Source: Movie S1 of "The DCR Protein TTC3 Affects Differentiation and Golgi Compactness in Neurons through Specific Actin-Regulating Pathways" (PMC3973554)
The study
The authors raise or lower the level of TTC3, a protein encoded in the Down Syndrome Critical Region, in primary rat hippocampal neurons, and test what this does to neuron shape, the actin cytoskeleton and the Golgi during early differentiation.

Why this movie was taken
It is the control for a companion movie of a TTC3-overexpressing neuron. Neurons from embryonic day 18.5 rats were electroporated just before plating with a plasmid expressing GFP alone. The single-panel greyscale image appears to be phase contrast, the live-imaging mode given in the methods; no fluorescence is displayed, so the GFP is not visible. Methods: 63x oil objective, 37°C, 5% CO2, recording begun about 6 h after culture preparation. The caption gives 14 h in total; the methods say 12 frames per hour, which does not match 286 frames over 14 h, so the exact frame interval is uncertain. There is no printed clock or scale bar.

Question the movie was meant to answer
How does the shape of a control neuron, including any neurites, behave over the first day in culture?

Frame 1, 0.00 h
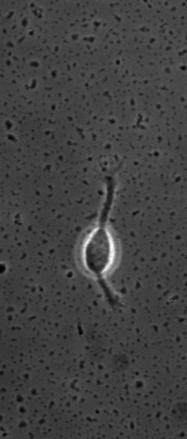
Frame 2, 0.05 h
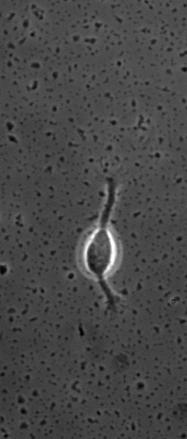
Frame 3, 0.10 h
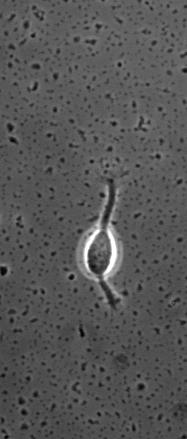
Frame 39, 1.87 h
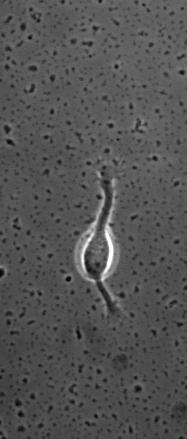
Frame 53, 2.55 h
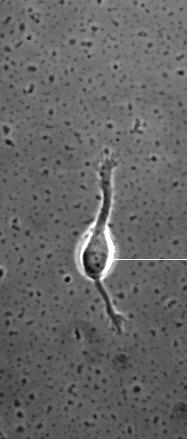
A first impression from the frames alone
The site where the growth cone first paused stays a structural boundary for the rest of the recording. Seen: for about two hours the longer neurite's dense shaft ends at nearly one place. After the growth cone moves on, the base of the paired strands lies at about that same place relative to fixed debris (for example 4.81, 5.16, 8.35, 10.36, 11.20 h). The strands merge near 9.9 h, reopen from about the same node by 10.36 h and merge again by 11.59 h. At 14.00 h the change from thick inner shaft to thin, knobbly outer shaft is again close to it. Earlier notes treated the paired strands and the thick-thin boundary separately and did not link them to the starting tip. Established: in other neurons, sites where growth cones pause can later form branches. Inference: the paused growth cone may leave a lasting adhesion, or a limit to the dense microtubule bundle, that later sets how far bulk filling spreads and where the process can split.

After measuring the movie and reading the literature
Neurite fork stays fixed beside a dark speck
In one young neuron, the place where a process first stalled became the usual base of its later fork, but an immobile dark speck lies at that place, so the movie cannot tell a lasting effect of the pause from a local snag.

What this movie cannot test comes first: there is one forked neurite in one cell, no adhesion or microtubule marker, and no clean substrate. The cause is therefore inference.

At the start the longer neurite is stalled. With every frame registered to debris, its dense shaft ends at row 180 in frames 1-44, mostly within a pixel. The growth cone then advances, and its splayed front resolves into two strands with a gap between them. The base of the gap could be located in 124 of 226 later frames, with a median at row 176. In 85 of those 124 it lies within about one shaft width of the original shaft end; in 39 it lies further out. Changing thresholds leaves this unchanged. The strands really do merge: sharp frames 202, 204 and 205 show no fork. The fork is found again near row 176 by frames 209-234, is absent in 235-262, and is found in only 5 of 24 frames at the end. The thick-to-thin step is less faithful: at row 181 in 5 of 8 epochs, with poor late fits. So the positional claim holds for the fork base, not securely for the width.

The explanation has a serious confound. A dark spot sits at row 183, motionless in every epoch. It resembles the specks scattered over this dirty substrate, and only 3.7% of random points fall so near one as strong. But the neurite always covers it. Its response to focus resembles overgrown specks only slightly more than it resembles plain shaft, so I cannot say whether it is debris or part of the cell.

Other evidence is divided. The second neurite also stayed nearly still at first, yet kept no step or fork there, so 1 of 2 neurites shows the effect. Against debris as a general cause, strands do not follow specks more than shifted copies do in any of five epochs. Simple geometry also contributes: a fork opens at the base of the growth cone that split. I favour a local contact at this spot, at about even odds. The overexpression movie never forms such a shaft and is no replicate.

The passages of the paper I read do not mention it; Fig. 1C shows the strands unmarked. The nearest opened paper finds that a single substrate microdot starts a branch in rat hippocampal neurons, and a review records branch precursors at pause sites. What remains new is one long-lived node in one cell. Many neurons on clean and dotted substrates would decide it.

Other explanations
(1) Cell-intrinsic legacy of the pause (lasting adhesion or microtubule-bundle limit): about 25%. For: shaft end and median fork base match within 4 px; precedent for paused growth cones leaving branch precursors. Against: the coincident spot; 1 of 2 neurites; 39 of 124 fork positions more than 5 px away. The spot could itself be such an adhesion, which this movie cannot separate.
(2) Geometry of a split growth cone alone: about 20%. The fork opens in frames 61-90 where the growth cone had been, and its base cannot move unless strands zip together; when they do, it moves outward, as the tail of detections to rows 166-173 shows. Against: it is usually found again near row 176 after the merge (frames 209-234).
(3) Imaging artefact: under 5% for node position (registration and threshold checks). Focus does affect detection in frames 206-212, but not in 221-234, where debris is also faint and the fork is found in 14 of 14.

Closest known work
Nearest opened: PMC4870857: one printed microdot acts as the initiation point for axon collateral branching in rat hippocampal and other neurons. Same: a small substrate spot fixes a branch site. Differs: designed dots 3-10 um wide and collateral branches, not debris and a split growth cone.
PMC8440873 (opened): review stating that paused points contain growth-cone remnants that act as precursors of branch sites, citing Szebenyi 1998. Same: pause site becomes branch site. Differs: axon branches, not a merging and reopening fork in an early neurite.
PMC3549987 (opened): zebrafish motor axons branch first by growth cone bifurcation; in vivo.
PMC3310070 and PMC5372798, opened: neurites on adhesive patterns; context only.
PMC4699001: zippering between axons; only the opening of its abstract seen.
PMC6793021 (Szebenyi 1998) and PMC4063290: tried, not available.
Left as new: only that one fork base kept near one site for hours through a merge.

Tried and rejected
First node detector locked onto debris at (198,99); replaced and threshold-tested. General pinning of strands by specks: no excess. Focus correlation as proof that the spot is debris: not decisive. My earlier suspicion that the frame-203 merge was mainly defocus: rejected, since sharp frames 202, 204 and 205 also lack the fork. Lateral SD: rows beyond the node corrupted by empty centroids and the spot biases row 182, so it carries little weight. Movie S2 as replicate: no fork to test.

